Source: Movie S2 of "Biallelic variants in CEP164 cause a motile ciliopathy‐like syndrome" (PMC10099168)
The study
The authors examine one adult man with non-cystic fibrosis bronchiectasis who carries two different stop-gain variants in CEP164 (p.R576* and p.Q1410*), one from each parent. CEP164 encodes a protein of the distal appendages of the ciliary basal body. They study his airway cells by immunofluorescence, electron microscopy and high-speed video.

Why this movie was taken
It is part of the diagnostic work-up of his airway cilia. It shows ciliated nasal epithelium obtained by nasal brushing, not cultured cells; it is the second of two nasal brushing movies, from a separate area to the first. Single panel, transmitted light, greyscale, no fluorescent marker; no healthy control is shown. The printed header gives 500 frames per second, with a clock running from +0 to +1000 ms. About half of the 501 frames appear to be repeats. No scale bar. The movie number comes from the file's caption; nothing in the frames names the sample.

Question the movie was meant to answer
What do the cilia of this patient's nasal epithelium look like, and how, if at all, do they move?

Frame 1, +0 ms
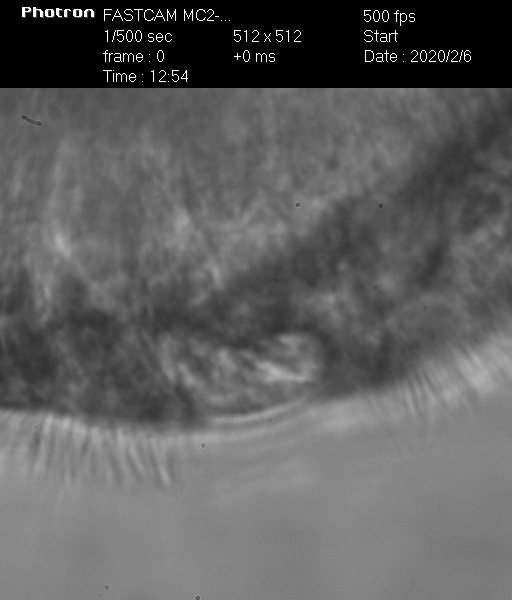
This is a strip of nasal epithelium seen edge-on, its apical surface facing the fluid. In healthy airway, each multiciliated cell carries a couple of hundred motile cilia, each growing from a basal body docked at the apical membrane. Dynein arms slide the axoneme's microtubule doublets to drive a fast power stroke and a slower, curved recovery stroke, roughly ten times a second depending on temperature, and neighbouring cilia coordinate to move mucus. CEP164, on the distal appendages, helps basal bodies dock and start axoneme growth, so severe loss would be expected to leave cells with few cilia; whether the cilia that do form beat normally is a separate question. One second at 500 frames per second should cover several beats.

At the start, this patient's cells clearly do bear cilia: two patches of fine, roughly parallel shafts project from the surface, so ciliogenesis is not abolished here. Between them, a bulging cell with refractile contents has a smooth apical edge without resolvable cilia. It may be a secretory cell, a cell that failed to ciliate or lost its cilia, or one whose cilia lie out of focus. The shafts lean within each patch, but a single frame cannot tell a stroke phase from a resting posture.

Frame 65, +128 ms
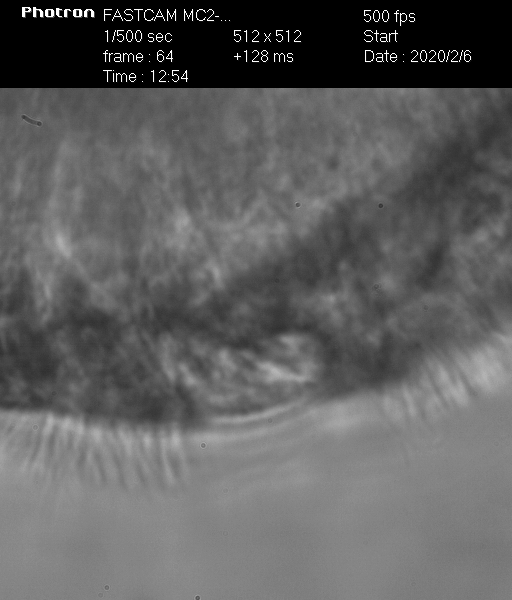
The cilia are beating, so the leaning seen at the start was a stroke phase rather than a resting posture. In both patches the shafts change tilt and curvature within tens of milliseconds, while the cell bodies behind them stay in place, so the movement belongs to the cilia and not to drift of the strip. The groups keep different time. In the larger patch, the half nearest the bulging cell sways toward that cell by about a seventh of a shaft length until about +85 ms and then slowly turns back, without finishing a cycle. The cilia at its far end lean away at about +34 and again at about +132 ms, a cycle of roughly 100 ms. The smaller patch swings away from the bulging cell between about +32 and +90 ms.

The axonemes' dynein motors must therefore be working, and neighbouring shafts stay roughly parallel, suggesting local coordination. Some CEP164 function probably remains. Patients with two copies of R576X have severe disease with motile-cilia features (PMC8752127), but p.Q1410* falls near the protein's C-terminus and might leave a partly useful product. The bulging cell still shows no resolvable cilia. Mucus transport cannot yet be judged.

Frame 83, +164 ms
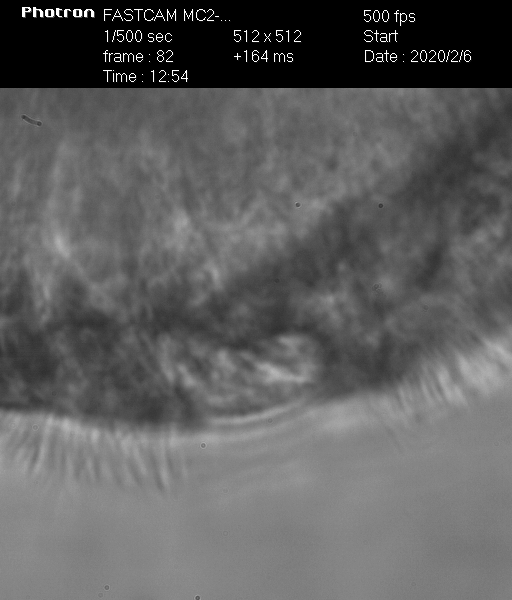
The cilia carry on beating, with the larger patch's near half in a slow, smooth sway. Its shafts drift away from the bulging cell by a little under a tenth of a shaft length between +128 and +164 ms, bases in place, without a quick swing. The bold shaft next to that cell changes position abruptly between about +130 and +140 ms, but its neighbours do not jump with it, so another row coming into focus is likelier than a fast stroke. Such steady bending suggests dynein activity that switches sides slowly here.

The excursion looks modest, and the shafts never fold toward the apical surface. That could mean a reduced stroke, or a beat plane tilted toward the viewer. The patch's far cilia move the other way over most of this interval, from a lean away from the bulging cell near +132 ms back toward it. The smaller patch's shafts edge toward the bulging cell until about +156 to +168 ms. The groups are therefore out of phase with one another.

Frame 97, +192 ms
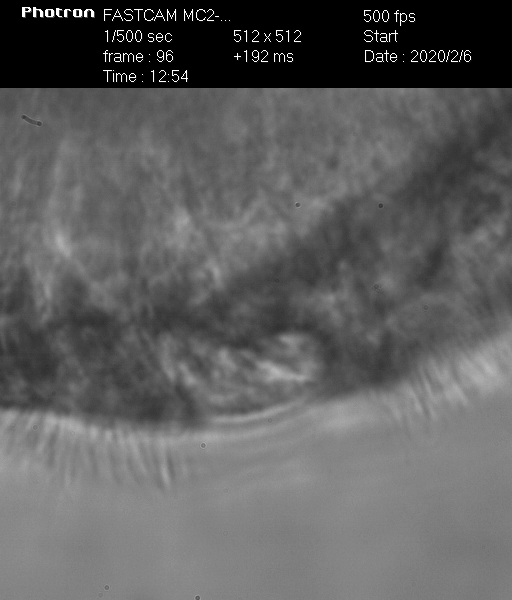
The lead now passes to the smaller patch, whose cilia make a quick swing away from the bulging cell. Its shafts nearest that cell reach out as faint, slanted lines until about +174 ms, then lose definition; by +188 to +192 ms a sharper set stands farther from the cell, while the cell bodies stay put. The swing starts near +168 ms and follows a slower drift in the other direction that took about 80 ms. In airway cilia the power stroke is the faster one, so this quick phase away from the bulging cell is probably the power stroke, although motion out of the focal plane hides part of the path.

In the larger patch, the near half creeps on to its farthest position away from the bulging cell by about +192 ms, and the edge shafts shift very little. The cilia farther along swing their tips back toward that cell until about +172 ms. Phase therefore varies within the patch, as it would in a metachronal wave or between cells that beat independently.

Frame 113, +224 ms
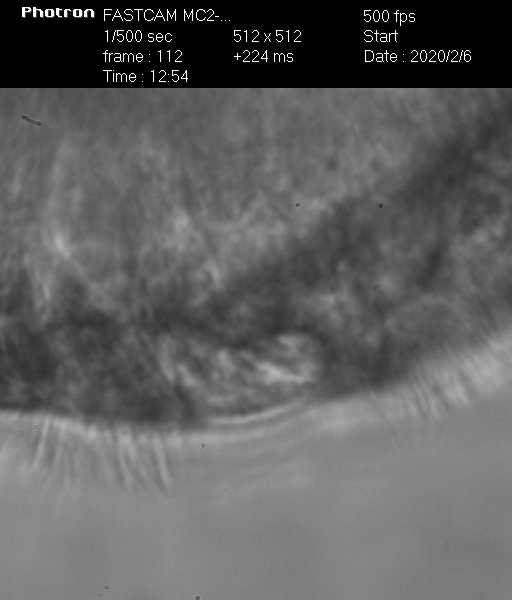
The larger patch's near half reverses its sway: its tips, farthest from the bulging cell at about +192 to +200 ms, start back toward it. That turn comes about 110 ms after the opposite one near +85 ms, so a full cycle here should last a little over 200 ms, or under 5 beats per second. The fine, even row breaks into fewer, bolder groups as it turns, while the edge shafts still lean toward the bulging cell and barely move their tips.

The patch is out of step with itself. Its cilia farthest from the bulging cell lean away from that cell, furthest near +216 ms, and their shafts sharpen through +224 ms. This could be a metachronal wave or separate beating by neighbouring cells; the cell borders are too indistinct to tell which. In the smaller patch, the quick swing ends near +204 ms and faint slanted shafts extend toward the bulging cell again from about +208 ms. Its turns at about +90 and +204 ms suggest a cycle near 110 ms, so it beats about twice as fast as the larger patch's near half. The bulging cell remains unchanged.

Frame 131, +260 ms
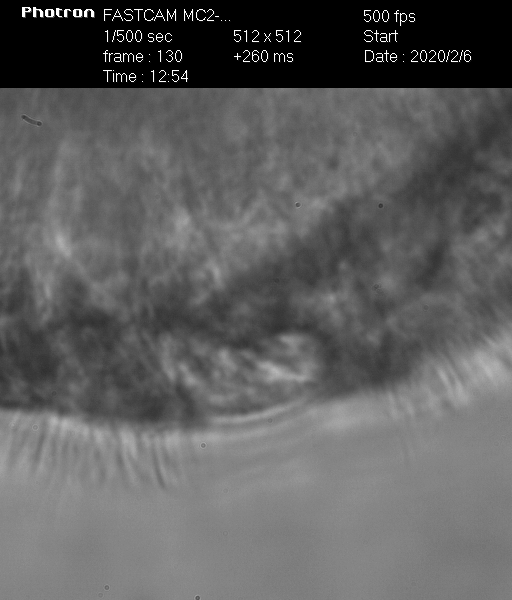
The larger patch's near half now swings back toward the bulging cell. The shafts next to the edge move by about a tenth of a shaft length toward that cell between +224 and +260 ms, and those farther in sweep more quickly from about +240 ms. The edge shafts keep almost the same reach. This is a beat that is slow and small at the edge, not one that is missing. Stiff axonemes or weak dynein drive could explain the small edge excursion, as could motion toward the viewer or a brushed cell in poor condition.

The far shafts of that patch still lean away from the bulging cell, but their tips drift back toward it by +260 ms, while the row between regains a finer, more even spacing. The smaller patch remains active: its shafts blur around +236 to +242 ms, then faint slanted ones reappear beside the bulging cell from about +248 ms. Beating thus differs between neighbouring groups in rate as well as phase.

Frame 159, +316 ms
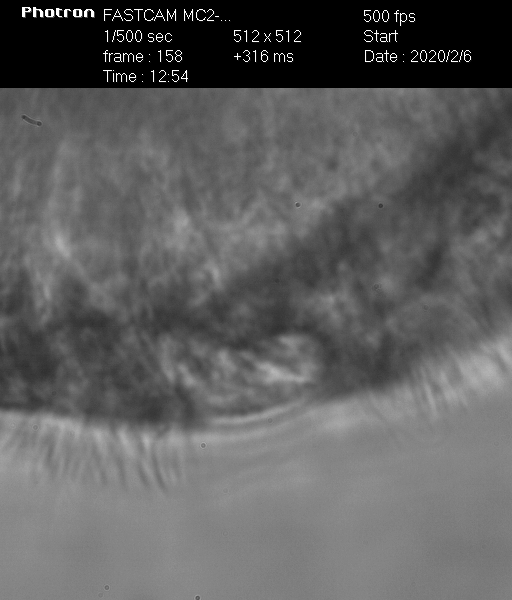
The larger patch's near half reaches its closest approach to the bulging cell at about +300 ms and turns back. That is about 215 ms after the same turn near +85 ms, so these cilia complete one slow cycle at about 4.7 beats per second. The edge shafts next to the bulging cell keep almost the same lean, so their bending adds little visible sweep. The patch's far cilia meanwhile come closest to the bulging cell near +264 ms and lean away again by +316 ms, roughly twice as fast.

The smaller patch also completes a beat. Slanted shafts beside the bulging cell sharpen by +270 ms, then the cilia swing away to an extreme at about +292 ms, and a sharp, steeper set is visible through +316 ms. Turns away from the cell at about +90, +204 and +292 ms give a cycle near 100 ms, or about 10 beats per second. Other changes in sharpness come faster than this and probably reflect rows crossing focus. Neighbouring cells therefore beat at very different rates, which a genetic defect or brushing damage could explain.

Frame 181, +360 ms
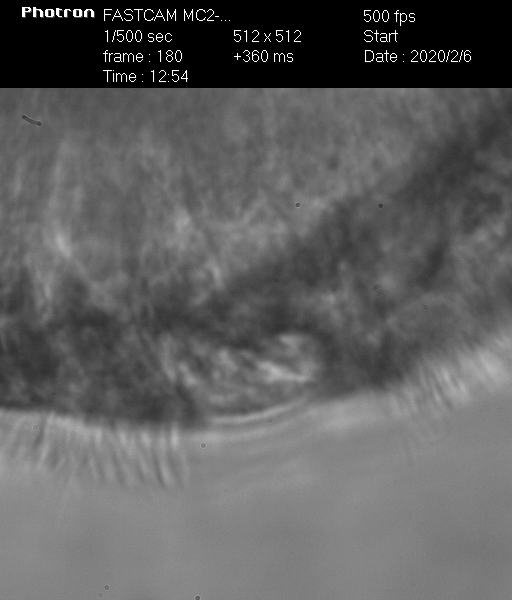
The smaller patch's cilia drift toward the bulging cell until about +350 ms, then begin another quick swing away from it. Defined shafts are still visible near +338 ms, and by +360 ms those nearest the cell have blurred while the row farther along shifts away. A slow approach followed by a fast return is what a recovery stroke followed by a power stroke would give, though the plane of view shows only part of it.

In the larger patch, the near half sways slowly away from the bulging cell, by a few percent of a shaft length, in the return half of its slow cycle. The edge shafts hold their tips in place, although their bases look slightly more upright from about +338 ms; bending confined near the base would suggest a weak or stiff beat, but a shift in focus could look similar. The far cilia keep an outward lean, with bold shafts from +338 to +360 ms, while their tips move back toward the bulging cell. They have now come closest to it near +84, +172, +264 and +362 ms, a cycle of about 90 to 95 ms, or nearly 11 beats per second.

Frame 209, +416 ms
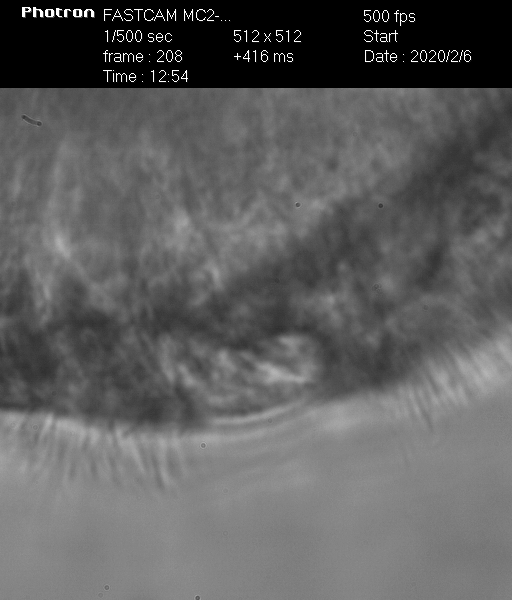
The larger patch's near half completes its slow sway away from the bulging cell. Its shafts move steadily by about a tenth of a shaft length from +360 ms and reach their farthest position near +416 ms, about 220 ms after the last such turn. The motion is continuous and slow, so these cilia are neither immotile nor pausing. The edge shafts take a smaller part in it, keeping nearly the same reach. Weak dynein drive could produce this, though tilt toward the viewer could hide part of the stroke. Farther along, the far cilia's bold lean persists to about +398 ms and then becomes finer.

In the smaller patch, the quick swing away from the bulging cell ends near +398 ms, about 105 ms after the last one. Faint shafts withdraw by +388 ms and a sharp set stands out by +416 ms. Its beat therefore stays near 9 to 10 per second, about twice that of the larger patch's near half.

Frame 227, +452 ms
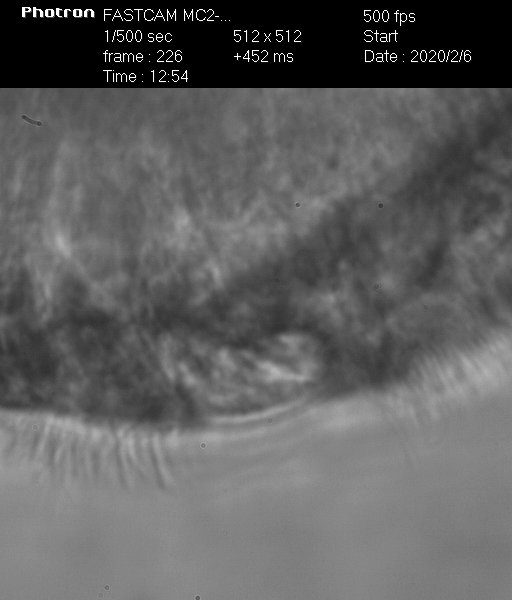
The larger patch's near half reverses and starts its faster swing back toward the bulging cell. Inner shafts sweep that way from about +430 ms, and the edge cilia sharpen and bring their curved tips slightly closer to the cell by +452 ms. The three swings in this direction seen so far look somewhat quicker than the returns, which suggests that the power stroke points toward the bulging cell here. The smaller patch's quick phase points away from that cell, which is the same direction along the tissue, so the two patches may share a polarity. The far cilia of the larger patch show their bold lean again near +434 to +440 ms.

In the smaller patch, the cilia are in their slow phase, drifting toward the bulging cell. The sharp set beside that cell changes in definition, standing out at +434 to +440 ms, and by +452 ms gives way to faint slanted shafts and a finer row farther along. Because the drift continues through these changes, they are probably rows crossing focus rather than extra beats.

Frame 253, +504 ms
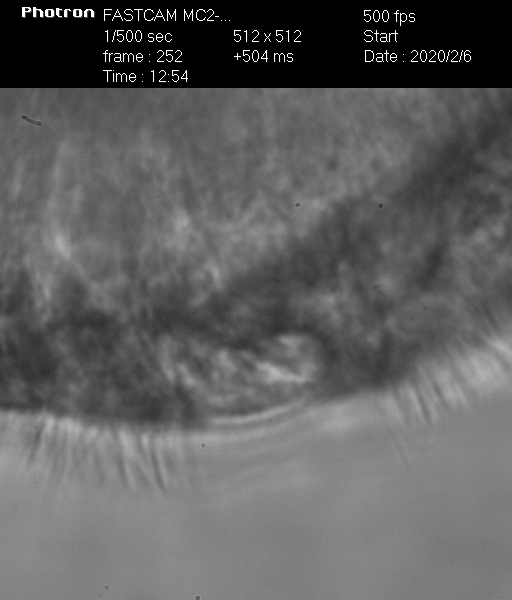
The smaller patch's cilia make another quick swing away from the bulging cell and end in a sharp, steep posture. Only faint slanted shafts are visible near that cell through about +478 ms; defined shafts then emerge by +486 to +496 ms and are boldest at +504 ms. The swing takes about 30 ms, against some 80 ms for the drift before it. Its turns at about +398 and +500 ms keep the cycle near 105 ms, or 9 to 10 beats per second, although rows crossing focus still change the sharpness.

In the larger patch, the far cilia lean away from the bulging cell at about +460 to +470 ms, lose definition by +478 ms, then recover that lean by +496 to +504 ms. That repeat is much quicker than their usual cycle of about 95 ms, so their rhythm is uneven here, or several rows are overlapping.

The near half keeps swinging toward the bulging cell. The edge cilia straighten and cluster into fewer, bolder shafts whose tips also shift slightly toward that cell. Their dynein-driven bending thus continues with little visible sweep, probably a weak stroke or one tilted toward the viewer.

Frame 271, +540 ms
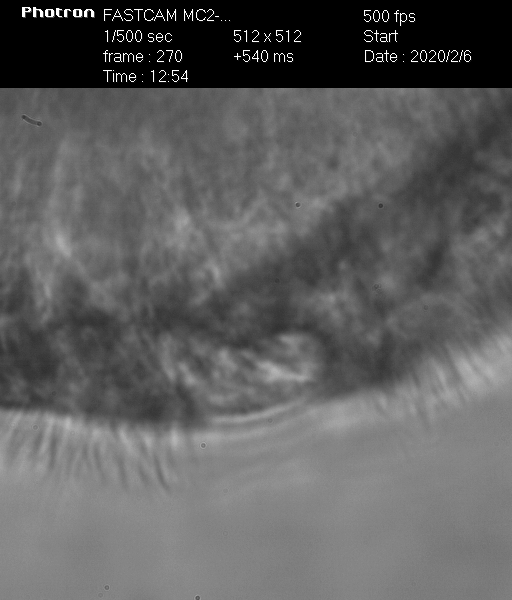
The larger patch's near half reaches its closest approach to the bulging cell at about +520 ms, some 220 ms after the last such turn, so its slow beat of under 5 per second is regular. The shafts rearrange into a finer row as they turn, while the edge cilia keep their tips almost fixed, again consistent with little sweep or motion toward the viewer.

The patch's far cilia go through another quick change of posture. The bold lean away from the bulging cell breaks up by about +510 to +516 ms, then leaning shafts return from +528 ms and stand out by +540 ms as several fine, evenly spaced shafts rather than one bold group. Leans about 35 ms apart would mean nearly 30 Hz as single beats, well above normal human airway rates. More likely, different rows cross focus in turn, and the tip movement remains near 11 Hz.

In the smaller patch, defined shafts persist to about +522 ms, then give way to faint slanted ones and a softer row by +540 ms as the cilia drift toward the bulging cell. Its dynein-driven bending therefore continues, at about twice the near half's rate.

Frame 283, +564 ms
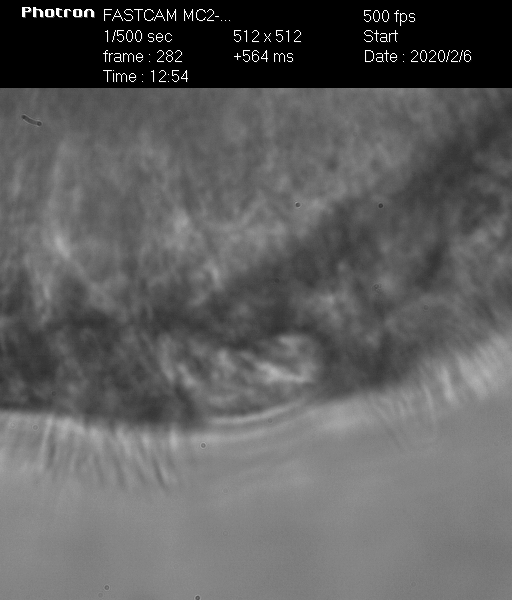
The smaller patch's cilia drive this interval. The shafts nearest the bulging cell lose definition by about +552 ms, then a closely spaced set sharpens by +556 to +560 ms. At +564 ms they give way to long, thin shafts slanting away from that cell, while one slightly farther along curves its tip back toward it, so the tips converge. Shafts less than one shaft length apart are thus probably at different points in their stroke. Poor coordination could produce this, as could a normal phase gradient or two rows overlapping in depth. The visible curvature does argue against rigid axonemes here, and means the dynein-driven bend extends along the shaft.

In the larger patch, the far cilia change from several fine shafts into one bold shaft leaning away from the bulging cell, with its neighbours blurred. The near half starts its slow return away from that cell, and the edge cilia again keep their tips almost fixed, so the contrast in visible sweep between the two patches persists.

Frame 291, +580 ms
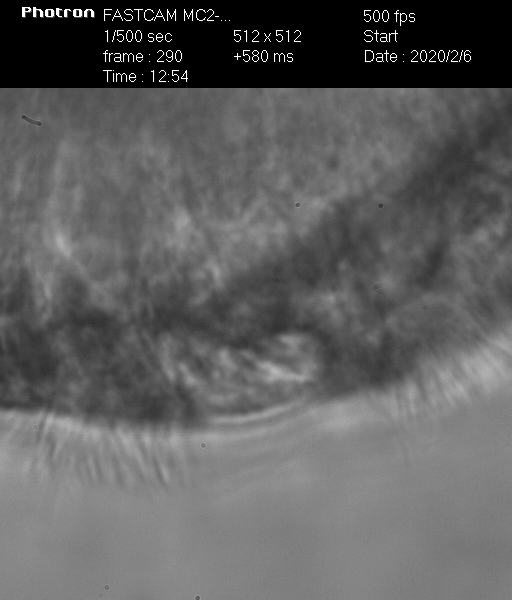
The smaller patch's cilia start another quick swing away from the bulging cell and leave their converging posture within about 10 ms, showing that it was a brief stroke phase rather than tangled or fixed shafts. The long slanted shafts and their curved neighbour lose definition by +570 to +572 ms. From +574 ms a finer, steeper set stands out near the bulging cell, and the bold shafts farther along, which swing first, soften into a more even row. Fast reshaping like this needs active dynein-driven bending, although different rows coming into focus probably add to it. The farther cilia leading the nearer ones would fit a metachronal wave running toward the bulging cell.

In the larger patch, the single bold far shaft gives way to several thinner ones leaning farther from the bulging cell, some appearing to cross. Crossing could mean poorly aligned strokes, or simply cilia at different depths. The near half drifts slowly away from the bulging cell, and the edge cilia again keep their tips almost fixed, so their weak visible sweep persists.

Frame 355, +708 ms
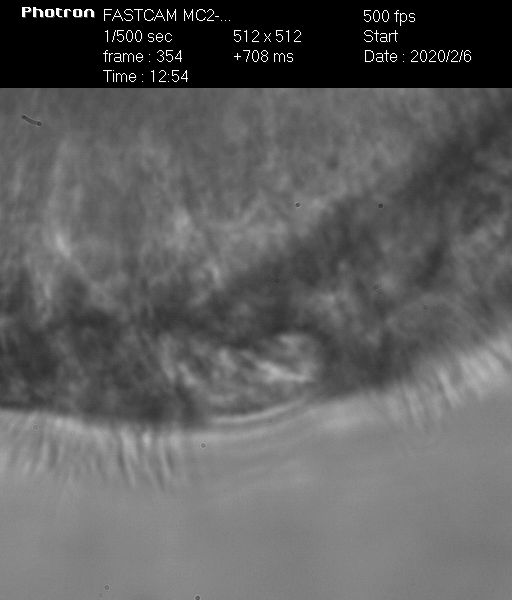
The larger patch's far cilia make the widest strokes so far: their tips swing toward the bulging cell by about +634 ms, away from it by about +685 ms, and part of the way back by +708 ms, over roughly an eighth of a shaft length. They lose their crossing, outward-leaning look and end as a steeper, more even row, so the crossing was transient rather than fixed misalignment. The near half completes its slow drift away from the bulging cell at about +622 to +632 ms and then swings back toward it through +708 ms. The edge cilia become slightly steeper and more curved, yet their tips move little, as expected from a weak stroke or one aimed partly toward the viewer.

The smaller patch's cilia complete one beat of about 100 ms. They swing away from the bulging cell by about +604 ms, drift back toward it until about +655 ms, and swing away again by about +705 ms. Longer shafts slant away from the cell at +622 ms, only faint slanted lines are left near it at +644 ms, and a steeper, defined set has returned by +708 ms. The regular cycle argues for working dynein bending and against flicker in focus alone.

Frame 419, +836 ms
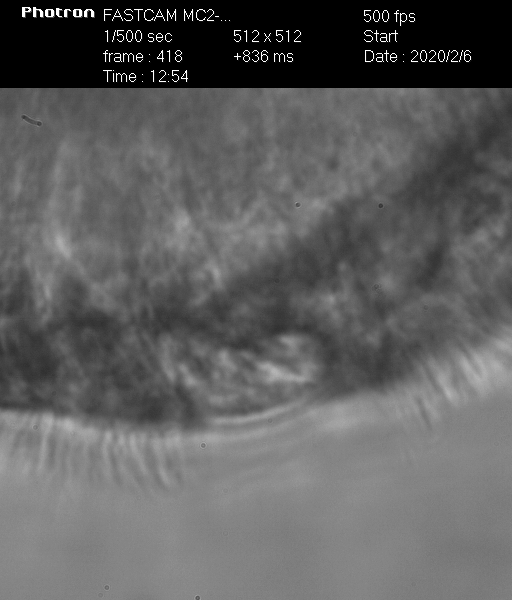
The larger patch's far cilia go through another lean and return, so dynein-driven bending continues there. They come close to the bulging cell near +725 ms, angle away from it in bold shafts from about +772 to +814 ms, and by +836 ms stand more upright in a finer, even row, a slightly slower cycle than before.

The near half sways away from the bulging cell by about an eighth of a shaft length, from a turn at about +720 ms to another near +835 ms, completing another slow cycle. Its inner shafts and the edge shafts turn at nearly the same time, so they are well coordinated with each other despite the low rate. The edge cilia spread from a few bold shafts into a regular row of gently curved ones, with little change in reach, which keeps a weak stroke or one aimed toward the viewer as the likeliest readings.

In the smaller patch, shafts near the bulging cell soften by about +750 to +772 ms, in the slow phase, and a defined set returns by +794 ms. A quick swing away from the cell follows at about +805 to +830 ms, and by +836 ms the boldest shafts lie farther along, with one distinct shaft still nearer it. The bulging cell still shows no resolvable cilia.

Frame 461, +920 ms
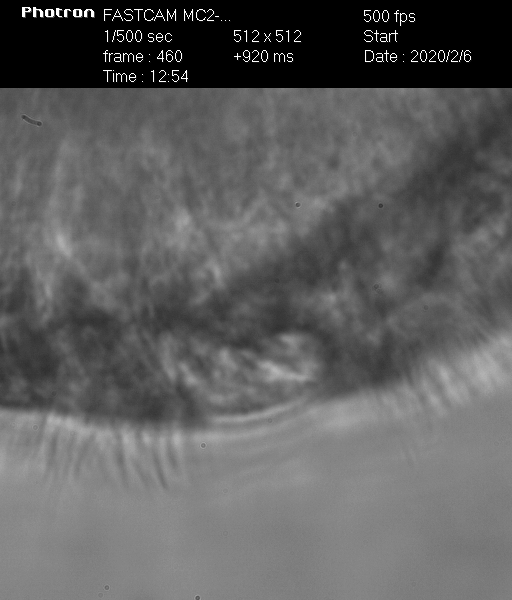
The larger patch's near half swings toward the bulging cell again, its tips moving by about a tenth of a shaft length from about +840 ms until they turn near +905 ms. The edge cilia become bolder and lean toward that cell, with a smaller tip movement. From about +878 ms the far shafts angle away from the bulging cell, and they still lean that way at +920 ms, so the fine, nearly parallel row becomes splayed, much as at +224 ms. The split recurs because the two halves beat at different rates and so drift in and out of step, which is harder to reconcile with a single metachronal wave crossing the whole patch. Two cells, or groups of cells, beating independently fit better.

In the smaller patch, the distinct shafts fade by +864 ms, leaving slanted ones near the bulging cell at +878 ms. A more defined set returns by +892 ms, then softens into a finer row by +920 ms. Its tip movement is smaller than in earlier beats, so this patch varies in vigour from beat to beat.

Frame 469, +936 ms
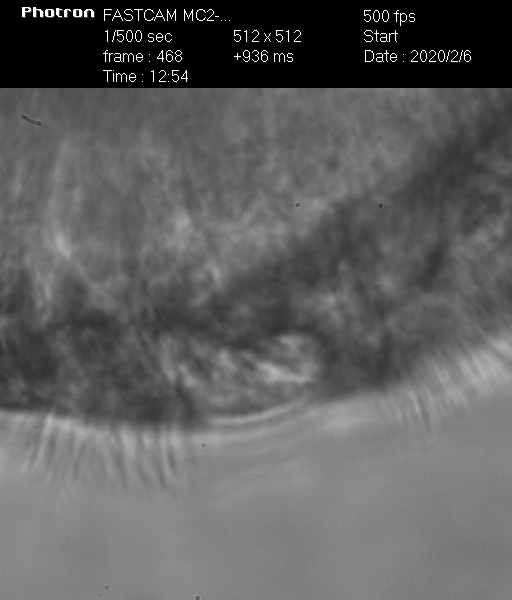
The smaller patch's cilia swing from a softened row back into the sharp, steep posture seen at +504 and +580 ms. Faint slanted shafts beside the bulging cell are still visible at about +922 to +926 ms. They give way to coarser shafts by +928 ms, and a defined, closely spaced set stands out by +934 to +936 ms. Reshaping within roughly 10 ms fits active dynein-driven bending, probably a fast stroke phase, although another row coming into focus could contribute.

In the larger patch, the farthest cilia keep their lean away from the bulging cell and become bolder, with defined shafts now showing slightly farther along the surface. The lean may be passing to the next cilia, as in a metachronal wave, but one short shift cannot show ordered travel. The edge cilia change mainly in curvature while their tips stay almost in place, so the split within the patch and the contrast in sweep between patches both persist.

